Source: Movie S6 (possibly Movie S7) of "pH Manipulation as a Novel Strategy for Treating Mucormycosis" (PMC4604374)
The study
The authors expose spores of Mucorales, the fungi that cause mucormycosis, to acetic acid and other acids in culture, and measure germination, growth, survival and intracellular pH.

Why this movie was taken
It appears to belong to a series (Movies S6 to S9) in which spores that had already germinated were exposed to different concentrations of acetic acid, because in patients spores may have germinated before treatment starts. The concentration in this file is not stated, and neither is the species for this series (Rhizopus microsporus is named for the similar series on ungerminated spores). Single panel, transmitted light, no fluorescent marker, 20x objective. The printed clock runs from 0 to 1080 min (18 h) over 217 frames, so about 5 min per frame. No scale bar. The exact moment of acid addition relative to 0 min is not given.

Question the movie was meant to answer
Does acetic acid affect fungal cells that have already begun to germinate, and if so, how?

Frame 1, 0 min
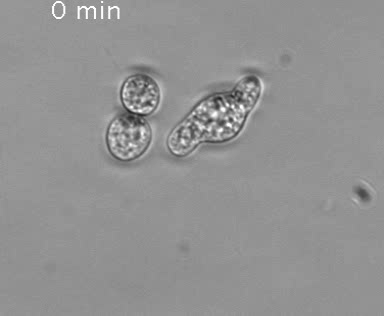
These are Mucorales spores caught early in germination, at two stages. A dormant spore first takes up water and swells evenly as its metabolism restarts and its wall is remodelled. Growth then becomes polarised: the cytoskeleton carries vesicles of wall material and enzymes to one site, and turgor pushes the softened wall out as a germ tube, which normally extends into a hypha largely without cross-walls.

The two touching round cells appear to be swollen spores that have not yet polarised, since neither has a visible outgrowth, although the lower one is larger and slightly oval. Their neighbour has gone further, with a short, blunt germ tube at each end of the swollen spore body. All three have smooth, intact outlines, so nothing suggests lysis or collapse. Their contents, however, are coarsely mottled, probably with vacuoles, lipid droplets or clumped organelles. In companion movies of the same series, germlings of this shape that go on growing start with finer, more even contents, and one that later becomes mottled then shrinks. Acid may therefore already be acting at 0 min, though one frame cannot show it.

The experiment probes whether this growth can continue in acetic acid. Undissociated acid crosses membranes and releases protons in the more neutral cytosol, which the cell must pump out at the cost of ATP. Continued tip extension would mean it copes; lasting arrest, shrinkage or loss of internal structure would suggest inhibition or death.

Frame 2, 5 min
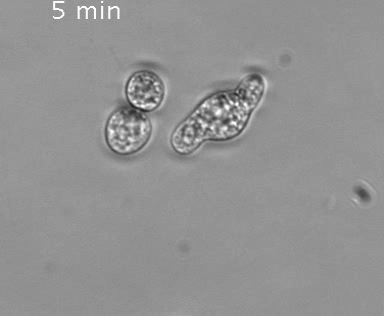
Neither germ tube extended measurably in these five minutes, and neither round spore swelled further or polarised. The germling keeps the same overall length and tube shape. The touching pair turned a little and shifted relative to the germling, so at least the pair is loosely attached and drifting passively.

The germling's contents are more telling. Its bright inclusions and the dark structures at the neck of one tube keep nearly the same arrangement, so its larger organelles did little net moving. In actively growing fungal cells, motors and cytoplasmic flow usually redistribute organelles within minutes. The stillness could mean that acid has already lowered cytosolic pH or ATP; in yeast, acidification makes the cytoplasm stiffer and organelles less mobile [PMC4850707]. This is a guess: growth may simply be slow or pausing, and one interval cannot show lasting arrest. The intact, unshrunken outlines show no gross loss of turgor.

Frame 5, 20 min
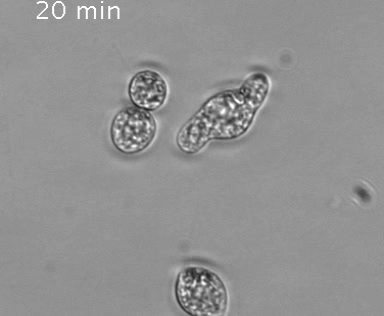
The larger round spore has begun to lose volume, while the germling is still not growing. In the last five minutes the spore's diameter fell by about 6% along both axes, roughly one-sixth of its volume, as its contents turned from fine and pale to coarsely mottled. Rolling alone could change the pattern but would hardly shorten both axes, so some water has probably left the cell. A similar change from fine to mottled contents preceded shrinkage of a germling in a companion movie. The smaller spore has barely changed size, and neither spore has polarised.

Both germ tubes keep their length and blunt shape, so polarised wall extension has stayed below detection for about 20 minutes. In two companion movies, germlings lengthened by about 8% and 28% within 15–20 minutes, so this one is not growing at a healthy pace. Its larger inclusions keep their places, although a bright fold near one tube neck changes shape, so the cytoplasm is sluggish rather than frozen. Acid-induced loss of cytosolic pH control or ATP is plausible; a lag after handling could look the same.

A fourth cell, oval and densely granular, drifted in from outside the field. Its whole body moved in, so this is not tip growth. No germ tube shows on its visible part.

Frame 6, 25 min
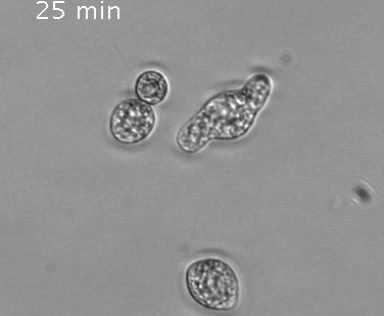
The smaller round spore has abruptly lost volume, faster than its partner did. Its diameter fell by roughly one-sixth in five minutes, which for a sphere means about 40% less volume. Rolling could not turn one round outline into a much smaller round one, and the spore still touches its partner, so replacement by another cell is unlikely. Its contents now look more compact, with a ring-like pattern around a paler centre.

The membrane probably became leaky, letting ions and water escape. Turgor then collapsed and the stretched, elastic wall recoiled evenly around the cell without visible rupture. Acid-driven ATP depletion or membrane damage could cause this. Acidified yeast also shrinks without such failure, but only by about 7% of its volume [PMC4850707]. A change in the medium's osmolarity fits less well, because the larger spore shrank only another 3% in diameter and the germling kept its size. Death is likely but not proven.

The germling still shows no tip growth. The fourth cell, now wholly in view, tapers bluntly at one end but has no germ tube.

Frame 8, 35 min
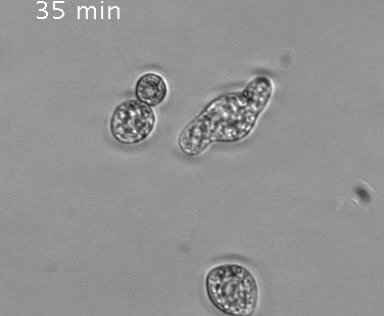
The small spore has stayed collapsed rather than recovering. Most of its volume loss was over by 25 min; since then its diameter has fallen only about 5% more, and it keeps the compact, ring-like contents. This fits a cell that lost turgor quickly and came to rest as its wall approached its unstretched size. A spore that could still seal its membrane and pump ions might take water back up, but in yeast volume recovery can take longer than ten minutes, so death remains probable rather than shown. The outline is unbroken, so the spore has not visibly burst.

Its larger partner is losing volume too, but gradually. Its diameter falls another 3% in these ten minutes and is now about 10% below the start, which means roughly one-quarter of its volume is gone. Both spores are therefore failing to hold water, at different speeds, which suggests a slow leak in one and sudden membrane failure in the other.

The germling keeps its size. Its tubes have not lengthened over 35 minutes, and its inclusions at the tube neck remain in place, making a brief pause less likely, though a long lag is still possible. The fourth cell keeps its width and is drifting partly out of view, without a visible germ tube.

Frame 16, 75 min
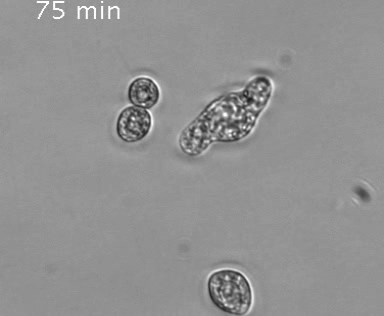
The larger round spore has now collapsed like its partner, and the fourth cell is losing volume as well. The larger spore shrank steadily, by about 8% in diameter between 35 and 60 min, then contracted sharply by 70 min, and its contents became denser. It is now almost 30% narrower than at 0 min, so about two-thirds of its volume has gone. A slow leak followed by abrupt membrane failure would explain this sequence, with the elastic wall recoiling around the cell without visible rupture. The fourth cell held its width until about 45 min and has since narrowed by nearly one-fifth, although some rolling could contribute.

These staggered losses argue against one sudden osmotic change and favour cells exhausting their acid defences, perhaps ATP-driven proton pumping, at different times. The first spore has not re-swollen in about 50 minutes, making lasting damage more likely.

The germling keeps its length and nearly its full girth, so it probably retains turgor, yet its tips remain arrested. Growth can evidently stop well before volume control fails.

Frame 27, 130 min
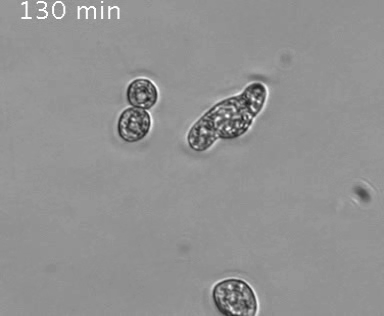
The germling has now lost its turgor too, so having a germ tube delayed volume failure but did not prevent it. It kept its length until about 105 min while narrowing slowly by about 6%, then contracted steeply, with the fastest change between 115 and 125 min. It is now roughly 15% shorter and about one-fifth narrower, which implies a loss of about half its volume. As in the larger round spore, a slow leak seems to precede the abrupt failure.

The spore body and both tubes contracted together, as expected if one continuous cytoplasm shares a single pressure. The membrane probably began leaking ions, water followed, and the stretched wall recoiled. The shortening is therefore elastic recoil, not growth in reverse. No tip visibly burst, and the inclusions mostly crowded together in their former arrangement.

The smaller round spore stays at its collapsed size, while the larger one and the fourth cell each narrow by about another 5%. None recovers, making death increasingly likely, though regrowth in acid-free medium would be the real test. The germling showed no tip growth for at least 110 min before this collapse, which supports growth arrest preceding membrane failure.

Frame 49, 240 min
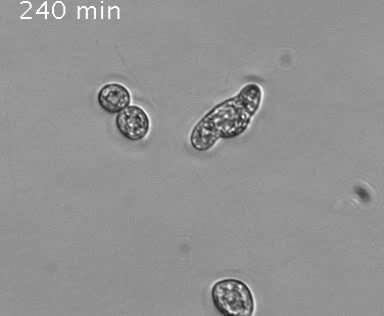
The germling finishes its collapse and all the cells then settle into a shrunken state. It was still contracting at 130 min: by 150 min it had become about 4–5% shorter, and it then crept down by roughly another 4% over the next 90 minutes. It is now about one-quarter shorter and narrower than at the start. The flattening curve fits a wall that has recoiled close to its unstretched size, with little turgor left to hold it open. The same inclusions stay in nearly the same arrangement, so there is no sign of organelle transport resuming.

The two round spores keep their reduced diameters, with no re-swelling about 215 and 170 minutes after their respective collapses. Their swinging around each other is probably passive drift of an adhered pair. The fourth cell has narrowed by a few percent at most.

No cell regains volume or grows, making a transient osmotic response unlikely and death more probable. Walls and granular contents persist, so any killing here has occurred without visible bursting.

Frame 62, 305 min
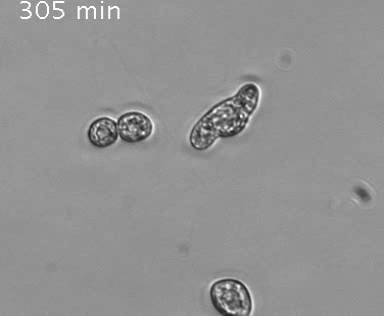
The cells stay collapsed and inactive, with no sign that any of them is restoring volume or growth. The germling keeps its reduced length and girth for another 65 minutes, and its inclusions hold their arrangement in the spore body and both tubes. The fourth cell also keeps its width. With little turgor to push the wall outward and no visible organelle transport, the germling seems to lack two things that tip extension normally needs.

Only the touching spores move: they swing through roughly 60 degrees, in uneven steps, while staying attached. The larger spore's oval long axis turns with the pair, as expected for two walls stuck together and carried passively. Mucorales spores have no flagella, and wall adhesion does not require a living cell. The smaller spore's altered internal pattern and slightly narrower outline probably reflect rolling rather than renewed transport or shrinkage.

Persistent stillness makes death more likely, but deep dormancy-like arrest cannot be excluded without regrowth in acid-free medium.

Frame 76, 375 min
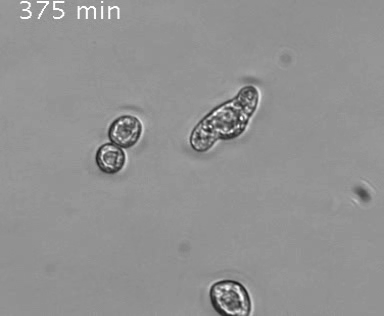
The fungal cells remain in the same collapsed, arrested state, and none has recovered turgor or resumed growth. The germling keeps its shape, its length to within about 1%, and the arrangement of its larger inclusions, so its slow final contraction has essentially ended. Neither germ tube extends, the fourth cell stays nearly the same size, and no wall visibly bursts.

The attached spores still move, but their swings reverse: they turn about 35–40 degrees by 330 min, swing roughly 20–25 degrees back by 340 min, then rock again before turning further by 375 min. This back-and-forth fits passive rocking by thermal motion or weak flow better than growth pushing on the pair. The smaller spore keeps its pale, ring-like internal structure throughout, so its contents show no clear reorganisation. Nearly four hours after the germling's collapse plateaued, irreversible damage is increasingly likely, though still untested.

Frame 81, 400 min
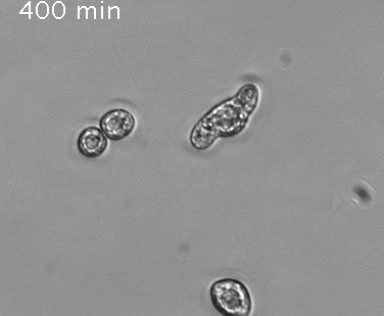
The cells remain arrested and shrunken over these 25 minutes, with no sign of recovering turgor. The germling and the fourth cell keep their size and the arrangement of their inclusions.

The attached spores swing back by about 25 degrees, in two steps by 390 min, undoing most of the last turn and ending close to their orientation at 370 min. They stay joined, so their walls still hold together, and the reversal again fits passive rocking rather than a steady push from growth. The smaller spore's inner ring changes from angular to rounder by 385 min without a change in cell diameter, most simply because the spore rolled. A ring that shows from several sides suggests a shell-like boundary, perhaps around a vacuole or condensed cytoplasm, though unlabelled optics cannot identify it. Nothing here indicates resumed organelle transport or wall growth.

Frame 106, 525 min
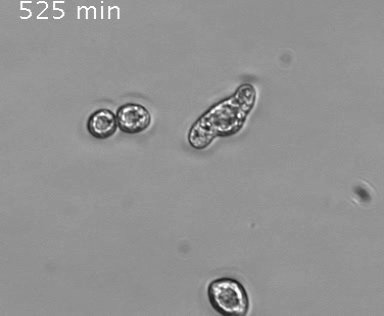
The fungal cells remain collapsed and arrested for another two hours, so whatever defence against acid they have left is not restoring turgor or growth. The germling's length is unchanged to within 1–2%, neither tube extends, and its larger inclusions keep their arrangement; the round spores also show no re-swelling.

The fourth cell shows a paler zone between the wall and a compact granular centre, at nearly unchanged width. With little turgor, its contents could be drawing inward. However, the zone has strengthened gradually, and the interiors of the other cells brighten slightly too, so a slow focus drift explains it at least as well.

The attached spores swing about 25 degrees, mostly after 440 min with a partial reversal near 505 min, and drift about half a cell diameter toward the germling. Their contact survives, so wall adhesion outlasts visible physiological activity. Irreversible damage remains the likeliest reading, untested without transfer to acid-free medium.

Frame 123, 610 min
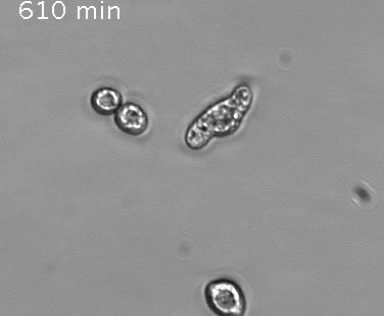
The cells remain collapsed and inactive for another 85 minutes, about 7.5 hours after the germling's volume loss levelled off. The germling keeps its length to within about 1%, neither tube extends, and the dark inclusions at the tube neck hold their places, so neither turgor-driven growth nor organelle transport has visibly restarted. The fourth cell keeps its width to within a few percent and its pale zone brightens around the granular core. From about 570 min the larger round spore shows a similar bright rim and darker centre. Because the interiors of all four cells brighten together, a slow focus drift is a simpler cause than simultaneous inward movement of their contents.

The attached spores turn about 45 degrees in one direction, fastest before 540 min and after 595 min. The larger spore turns but stays in place relative to the germling, while the smaller one swings around it. The larger spore is therefore probably the loosely held pivot, and weak flow or thermal motion carries its partner; no growth drives this. Irreversible damage remains the likeliest reading.

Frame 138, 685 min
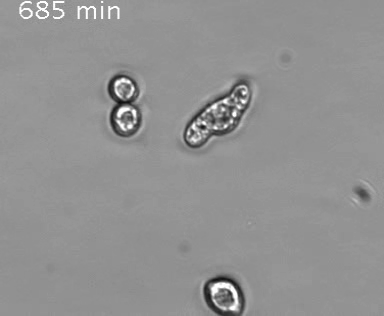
The cells stay collapsed and arrested, with no sign of restored turgor or polarised growth by 685 min. The germling keeps its length, its blunt tubes and the arrangement of its inclusions, and the fourth cell keeps its width and its compact core.

The attached spores turn by about 50 degrees, about half of it between 635 and 650 min. The smaller spore again does most of the travelling, which supports the larger one being the loosely held pivot. The larger spore already had a pale rim and a darker centre before this step; during it the dark centre only becomes more central, as a small roll would produce, so renewed organelle transport need not be involved.

All three cells without germ tubes now show a pale zone around a darker core. Their cytoplasm may have condensed inward after turgor loss, but the pattern strengthened gradually in all of them as their outlines thickened, so drifting focus on rounded, refractile cells is the simpler explanation. Irreversible damage remains likely but unproven.

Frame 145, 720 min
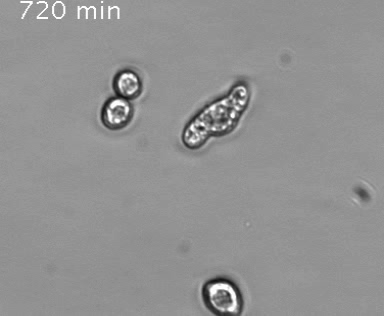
The fungal cells stay collapsed and arrested, so nearly ten hours after the germling lost its turgor, neither osmotic control nor tip growth has visibly recovered. The germling keeps its length, its blunt tubes and its dark inclusions at the tube neck, and the fourth cell keeps its width and compact core.

The attached spores turn by about 25 degrees, all of it by 695 min, then lie still for the remaining 25 minutes. Relative to the germling, the larger spore now travels at least as far as the smaller one, so my earlier view of it as the pivot does not hold generally. Short shifts followed by rest suggest a joined pair that is loosely held and nudged by weak flow or thermal motion.

The larger spore keeps its pale rim and dark centre through the turn, which shows no sign of organelle transport. Irreversible damage remains the likeliest reading, though viability is untested.

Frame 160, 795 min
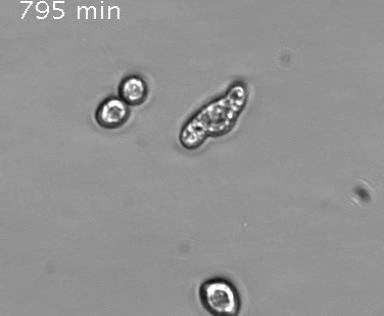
The fungal cells remain collapsed and arrested for another 75 minutes, almost 11 hours after the germling's volume loss levelled off. The germling keeps its length, its blunt tubes and the dark inclusions at the tube neck, and the fourth cell keeps its width and compact core. Neither turgor-driven wall extension nor organelle transport has visibly restarted.

Only the attached spores move relative to the others. They turn by about 25 degrees within the first ten minutes, creep a little further by 760 min, then swing back a few degrees by 795 min. This time the smaller spore does most of the travelling, so neither partner is a consistent pivot. The larger spore's oval axis turns with the pair, which fits walls still stuck together and nudged passively. Its dark centre and the smaller spore's inner ring both persist.

Such prolonged inactivity favours irreversible damage, but stillness in acid cannot distinguish death from deep arrest.

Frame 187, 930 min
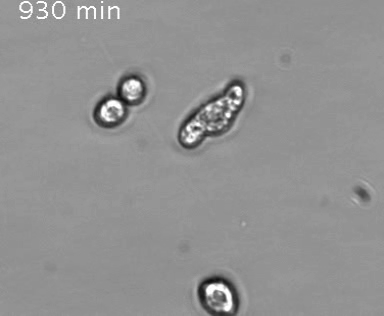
The fungal cells remain collapsed and arrested for another 135 minutes, about 13 hours after the germling's volume loss levelled off. The germling keeps its length, both tubes stay blunt, and the dark inclusions at the tube neck hold their places, so neither turgor-driven wall extension nor organelle transport has visibly resumed.

The attached spores now hardly move, shifting and turning only a few degrees before settling close to their earlier orientation. With the passive rocking nearly stopped, neither spore shows movement that would point to growth or transport, and their contact persists.

The pale zones and dark cores of the larger spore and the fourth cell look less distinct, while the cell outlines thicken inward, which points to continuing focus drift. These cores are therefore weak evidence for condensed cytoplasm. The sustained lack of volume recovery is firmer evidence for irreversible damage, though viability remains untested.

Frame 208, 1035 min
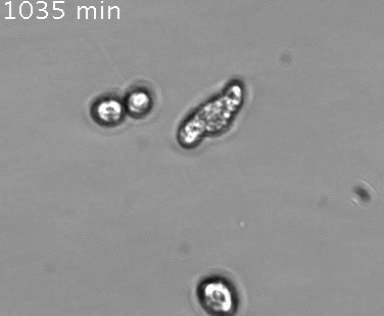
The fungal cells remain collapsed and arrested, nearly 15 hours after the germling's volume loss levelled off. The germling keeps its length and blunt tubes, and its larger inclusions hold their places. The dark ones at the tube neck look fainter, but all the outlines thicken slightly too, so a focus change explains this better than breakdown of the contents. The fourth cell keeps its width.

The attached spores barely move until about 1000 min, then turn roughly 30 degrees, most of it between 1020 and 1035 min. The smaller spore swings around its nearly stationary partner, and the spacing between them is unchanged, so the walls still adhere. The larger spore's internal pattern changes during this turn, most simply because it rolled; renewed passive rocking needs no living cell.

In the one cell that had germ tubes, this advance has not brought protection. In two companion movies germlings lengthen within 20 minutes and form hyphae, so the arrest is not typical of such cells on this microscope. Attributing it to acid still needs the stated conditions of each movie, and proving death requires regrowth tests.

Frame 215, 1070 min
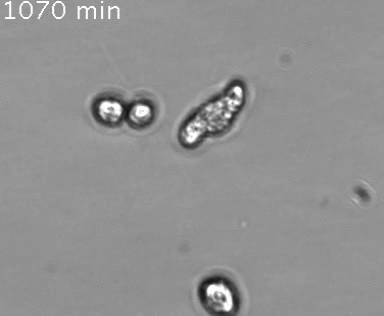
The fungal cells stay collapsed and arrested to nearly the end of the movie, more than 15 hours after the germling's volume loss levelled off. The germling keeps its length, its blunt tubes and the arrangement of its larger inclusions, and the fourth cell keeps its width, so neither turgor-driven wall extension nor organelle transport has visibly resumed.

Only the attached spores move relative to the others. They turn about 20 degrees in the same direction as before, roughly half by 1040 min and most of the rest between 1065 and 1070 min, with near-stillness between. The smaller spore again swings around its nearly stationary partner at unchanged spacing, which fits passive nudging of stuck walls. The larger spore's central pattern softens, probably through slight rolling.

Overall, tip growth was already absent while the germling still held its turgor, and collapse came at different times without visible bursting. Acid-driven energy and membrane failure remains the likeliest cause, but it is inferred, and death is untested.

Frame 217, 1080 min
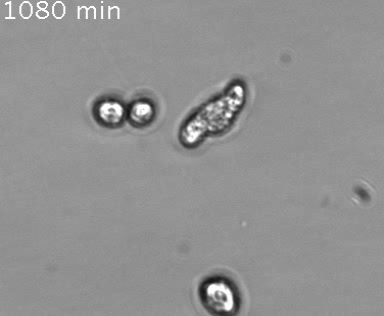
The fungal cells end the movie as they were ten minutes earlier: shrunken, with no sign of regained volume or renewed polarised growth. The germling keeps its length, both blunt tubes and the arrangement of its inclusions, and the fourth cell keeps its width. The attached spores turn only a few degrees and stay joined. The smaller one's bright interior changes pattern slightly at constant diameter, which fits a small roll better than organelle transport.

Over 18 hours, none of the four cells extended a visible germ tube, and all lost volume without visible bursting. Failure of acid-stressed energy supply and membranes remains the likeliest explanation, but this movie measures neither pH nor ATP. Untreated controls and transfer to acid-free medium would be needed to establish cause and death.

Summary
A germinating Mucorales spore grows by delivering wall material to one site while turgor stretches the softened wall. Undissociated acetic acid can enter the cell and release protons, which the cell must pump out using ATP. Here one germling with two short tubes and two swollen, unpolarised spores were present at 0 min, all with coarsely mottled contents; a fourth cell drifted in from 10 min. The germling's tips never visibly extended, and its larger inclusions barely moved. Volume then failed cell by cell: the smaller round spore shrank abruptly by 25 min; the larger one leaked slowly from 15–20 min and collapsed between 60 and 70 min; the fourth cell narrowed by about one-fifth between 45 and 75 min; and the germling, after slight narrowing, collapsed between about 110 and 150 min, ending about one-quarter shorter and narrower. Leaky membranes, lost turgor and elastic wall recoil would explain this. No cell visibly burst, regained volume or grew by 1080 min; later movements of the touching spores look passive.

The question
The movie answers this partly. The one clearly germinated cell failed to grow and later shrank, as seen by comparing 0 and 75 min (same length, no growth) with 400, 720 and 1080 min (shorter, narrower, unchanged thereafter). Companion movies of the series help: in two of them germlings lengthened by about 8% and 28% within 15–20 minutes and became hyphae, while in a third one germling stalled, turned mottled and shrank as its neighbour later grew. Acid therefore probably does affect germinated cells, perhaps in a dose-dependent way. The limits are considerable: one germling here, no concentration stated for any of these files, and an unstated time of addition. The mottled contents suggest acid may have acted before 0 min. Neither pH nor membrane integrity was measured, so the mechanism is inferred, and death remains untested without transfer to acid-free medium.

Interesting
1. Among the three cells present from the start, the sharp collapse went from smallest to largest. Smaller cells have more surface per volume, so acid might exhaust their buffering and ATP sooner. Confidence is low: the larger round spore began to shrink before the smaller one collapsed, and in a companion movie a germling shrank while its smaller round neighbour kept its size. Test: track size, stage, cytosolic pH and collapse time in hundreds of cells.

2. The germling kept most of its volume for about 110 min without growing. Tip growth may therefore fail while turgor persists, through lost vesicle delivery or ATP. In yeast, acidification alone stiffens the cytoplasm and stops particle motion [PMC4850707]. The timing is clear; the cause is a guess. Test: image pH, ATP and vesicle markers alongside a membrane-integrity dye.

3. The round spores lost about 60–70% of their volume, yet their walls shrank with the contents rather than the protoplast visibly pulling away. Acidified yeast loses only about 7% of its volume [PMC4850707], so membrane failure with recoil of a strongly stretched, elastic wall seems likelier here. Confidence is moderate, because slow focus drift obscures the wall–membrane boundary later in the movie. Test: label wall and membrane, then compare acid with graded osmotic shock and with membrane permeabilisation.

